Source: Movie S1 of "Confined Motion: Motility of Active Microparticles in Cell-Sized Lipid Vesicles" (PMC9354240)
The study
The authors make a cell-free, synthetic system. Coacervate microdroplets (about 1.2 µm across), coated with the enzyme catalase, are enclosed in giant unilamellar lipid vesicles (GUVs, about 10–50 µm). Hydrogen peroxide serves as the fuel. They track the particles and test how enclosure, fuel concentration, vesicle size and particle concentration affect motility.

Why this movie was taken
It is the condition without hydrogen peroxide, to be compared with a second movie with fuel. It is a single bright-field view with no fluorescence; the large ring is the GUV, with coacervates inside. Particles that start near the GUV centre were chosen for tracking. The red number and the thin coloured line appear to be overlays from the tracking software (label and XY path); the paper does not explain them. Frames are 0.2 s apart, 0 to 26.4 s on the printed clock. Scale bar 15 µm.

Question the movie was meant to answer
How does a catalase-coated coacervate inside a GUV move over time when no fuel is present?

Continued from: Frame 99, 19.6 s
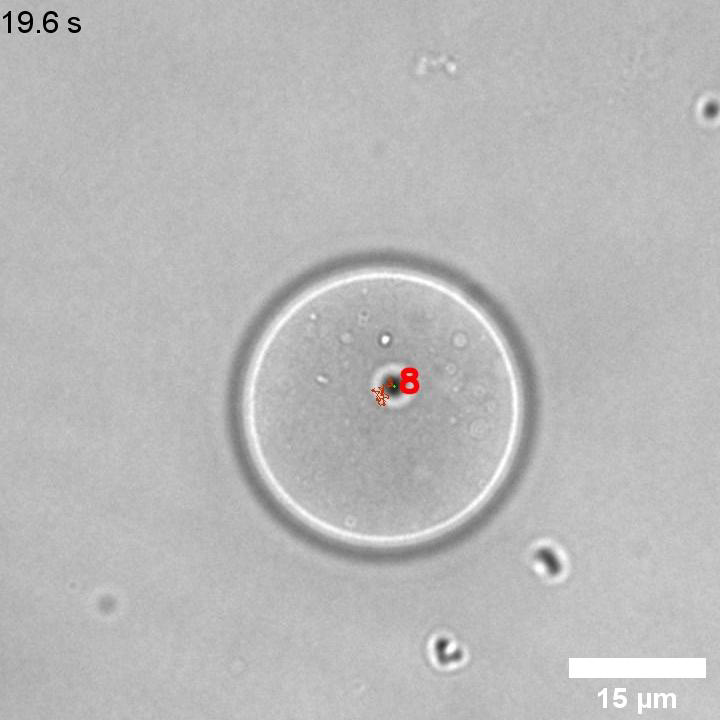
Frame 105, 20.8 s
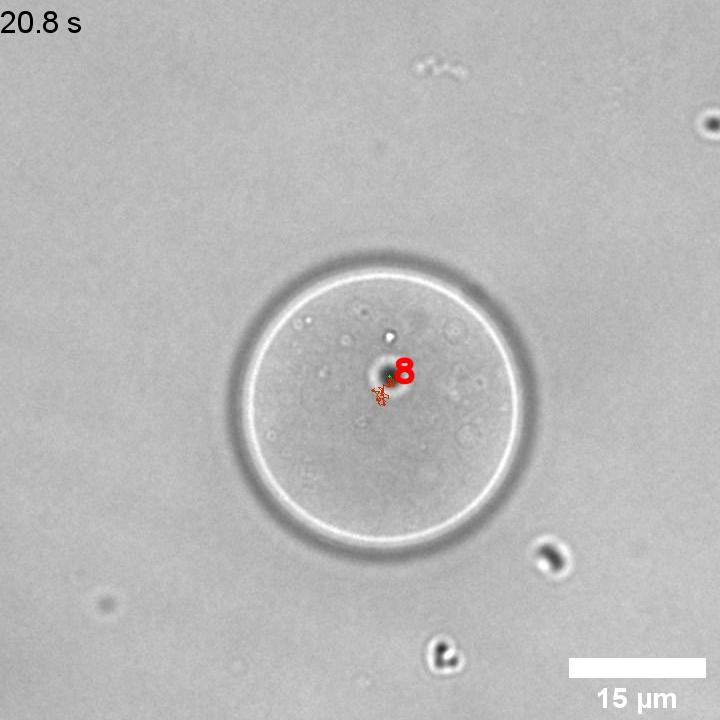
Thermal motion carries the tracked coacervate about 1.1 µm, mostly outward, to roughly 3.6 µm from the vesicle's centre, its greatest excursion so far. It stays still for 0.2 s, shifts about 0.6 µm by 20.0 s, then creeps the same way in smaller steps. Its halo moves with it, so the net shift is real. Free diffusion of a 1-2 µm sphere in water would give about 1-1.4 µm in 1.2 s, so a short outward run like this needs no propulsion. It nudges the rough diffusion estimate back to about 0.07 µm²/s. About 11 µm still separates the coacervate from the nearest side membrane.

The neighbour moves only about 0.6 µm and remains bright. The gap narrows from about 5.3 to 4.3 µm mainly because the tracked coacervate approaches, which chance alone could produce. The elongated lumen body fades to a rounder spot, probably by turning or defocusing.

Outside, the rotating pair or small cluster shifts about 1.6 µm nearly opposite to the coacervate, again against shared flow, while the faint chain straightens slightly.

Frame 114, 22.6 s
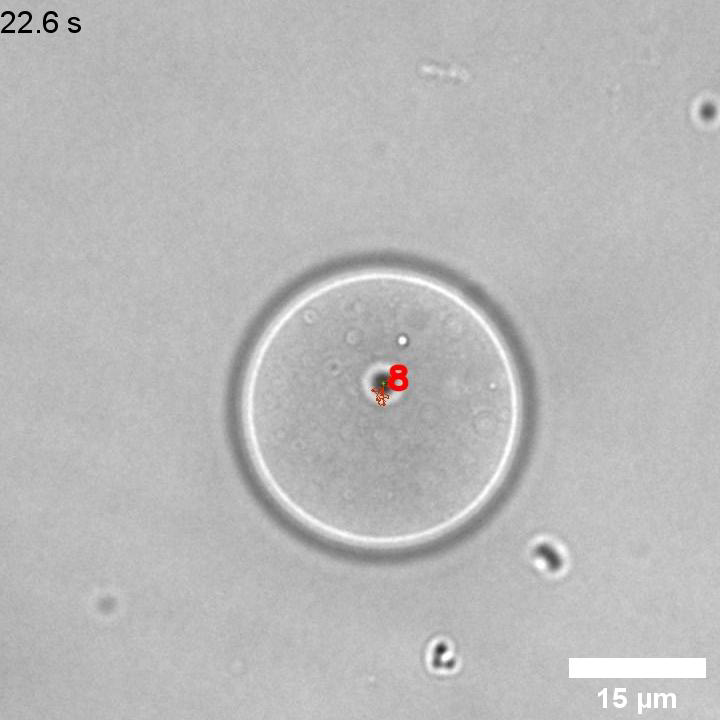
Thermal motion turns the tracked coacervate back. It first edges outward to about 3.8 µm from the vesicle's centre at 21.0 s, then retreats gradually from 21.2 s, with its biggest step, about 0.4 µm, near 21.6 s, to roughly 2.7 µm from the centre; the net move is about 1.1 µm. Its halo shifts too, so the return is real. The side membrane was still over 10 µm away, so the reversal was not a bounce. Lost direction suits a particle without fuel, although passive diffusion and weak propulsion can look alike over so few steps. Free diffusion of a 1-2 µm sphere in water would give about 1.2-1.6 µm in 1.8 s; the running estimate is about 0.07-0.08 µm²/s, so modest extra drag remains plausible.

The neighbour moves about 1.5 µm, mostly sideways, and the gap reopens to about 5 µm, so the recent approach was not sustained attraction. A bright lumen body near the membrane becomes a faint ring, probably by diffusing vertically.

Outside, the rotating pair or small cluster moves about 1.6 µm and rounds again, while two dark clusters shift only about 0.3 µm.

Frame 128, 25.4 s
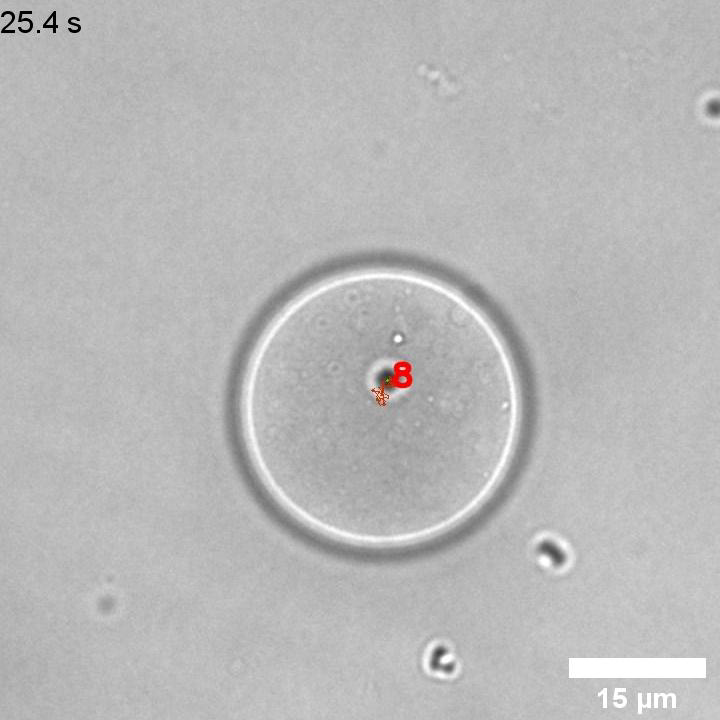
Thermal motion again leaves the tracked coacervate close to where it was. It slips about 0.3 µm inward by 23.0 s, recovers by 24.0 s, then shifts about 0.4 µm, mostly sideways, in the last 0.6 s. Its net move is only 0.6 µm, against 1.6-2.2 µm for a 1-2 µm sphere freely diffusing in water over 2.8 s.

After 25 s the coacervate has moved about 3 µm from its start near the vesicle's centre. The running estimate of 0.07 µm²/s predicts about 2.7 µm, so short steps and the whole journey agree without a lasting push, although one long displacement is weak evidence.

The neighbour wobbles with little net change, about 0.5 µm, and stays nearly 5 µm away. A small bright lumen body lies within about 1 µm of the side membrane, so smaller particles probably explore the edge that the tracked coacervate has not reached.

Outside, the faint chain kinks and shortens, and the two dark clusters shift about 0.5 µm in nearly opposite directions, against shared flow.

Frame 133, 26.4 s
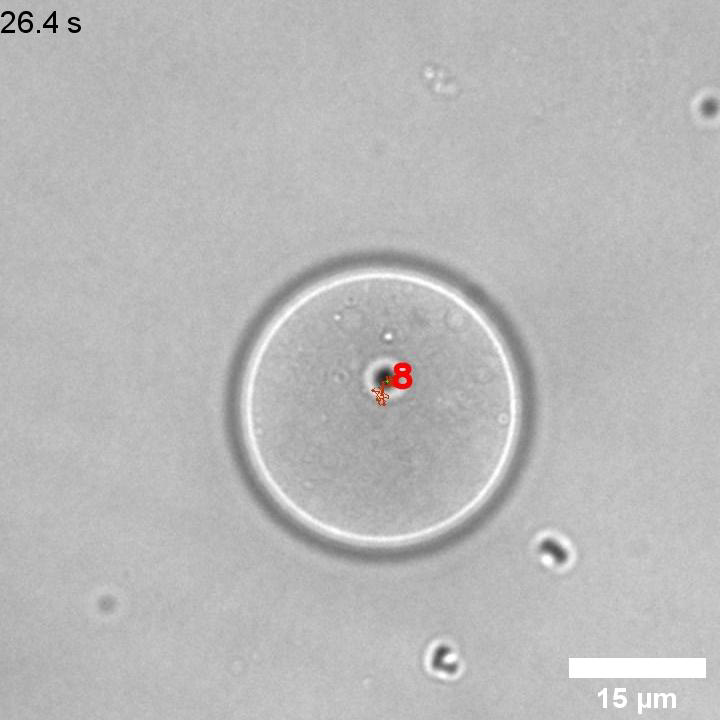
Thermal motion leaves the tracked coacervate almost in place: it shifts about 0.3 µm in 1 s, where a 1-2 µm sphere diffusing freely in water would move 0.9-1.3 µm. Its whole 26.4 s path fits within roughly 2 by 3.5 µm, ending about 3 µm from the vesicle's centre and over 10 µm from the side membrane. Without fuel it wanders with frequent reversals and never tests the lateral wall. A rough estimate of 0.06-0.07 µm²/s fits passive diffusion with extra drag, perhaps from a nearby vesicle floor or large effective size. Mean squared displacement grows in proportion to time from 0.2 to 6 s, as in passive diffusion, but one short track cannot exclude weak propulsion.

The neighbour moves about 1.1 µm, mostly sideways, keeping the gap near 4.6 µm. The small body beside the membrane slides about 1.4 µm along it, becoming a ring by 26.0 s, probably by diffusing vertically, so the membrane does not hold it fast.

Outside, the two dark clusters shift about 0.3 µm while a round particle moves 0.5 µm the opposite way, against shared flow.

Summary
The vesicle encloses fluid and catalase-coated coacervates. Without peroxide, catalase has no substrate, so thermal collisions should drive motion while nearby membrane adds drag. From 0 to 10.8 s the tracked coacervate jittered within about 1.6 µm of the vesicle's centre. It then wandered outward with reversals, reaching about 3.8 µm at 21.0 s, returning to about 2.5 µm by 23.0 s and ending about 3 µm away at 26.4 s. Its mean squared displacement grows in proportion to time from 0.2 to 6 s at roughly 0.06-0.07 µm²/s, and successive steps are uncorrelated. The reversals rode on a net shift of about 3 µm, which such diffusion would reach or exceed about one time in four, so it needs no drive. Smaller lumen bodies moved faster and crossed focus, notably the neighbour after about 7 s. Outside, two dark clusters moved about 1.6 µm the same way in the first 5 s, probably in weak flow, then went different ways. The vesicle slipped only about 0.5 µm. The defocused spot outside never moved, so it may be stuck to a surface or lie in the optics.

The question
Without fuel, this coacervate moves by short, often reversing steps and stays within roughly 2 by 3.5 µm for 26.4 s, over 10 µm from the side membrane. The movie answers the question for one particle: its motion is indistinguishable from passive diffusion, though one short track cannot exclude weak propulsion or slow drift. Free catalase-coated coacervates of about 1.2 µm without fuel were likewise Brownian, with linear mean squared displacement (PMC8617035). Side-wall confinement was never tested. In the paper's companion movie with fuel, the tracked particle covers about 5 by 5 µm at roughly 0.2 µm²/s, three times higher, also without visible persistence. That particle looks smaller, about 1.4 against 2 µm across the dark core, and sits in another vesicle, so this pair alone cannot assign the difference to fuel. Many particles of matched size are needed.

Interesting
First, the tracked coacervate diffuses about three times slower than a 2 µm sphere should in water, while its neighbour moves near the water-like rate. Scaling the fitted value for free coacervates without fuel (PMC8617035) to this size would give about 0.14 µm²/s, still about twice what is seen here. A nearby vesicle floor could explain the rest; contact with a bottom surface has been suggested to slow larger coacervates (PMC12412170). I am fairly sure of the difference, less of the cause. Confocal height measurements and inert beads of known size in the same lumen would test it.

Second, clusters outside the vesicle tumble, and one chain of small beads folds and reopens throughout the movie, yet its parts stay visibly separate. If they are coacervates, their polymer coat, which stabilises such droplets against coalescence (PMC12412170), may let them stick without fusing; the small, bright beads could instead be lipid vesicles. I am sure of the flexing, unsure of the identity and mechanism. Longer imaging with two droplet dyes and a lipid dye, varying coat and salt, would show whether contents mix.

Third, the lumen holds many bodies smaller than the tracked particle, and one slid along the membrane at 25.4-26.4 s. They could be small coacervates or lipid vesicles, and edge contact may be only transient. I am unsure of their identity. Separate catalase and lipid labels with three-dimensional tracking would distinguish them.

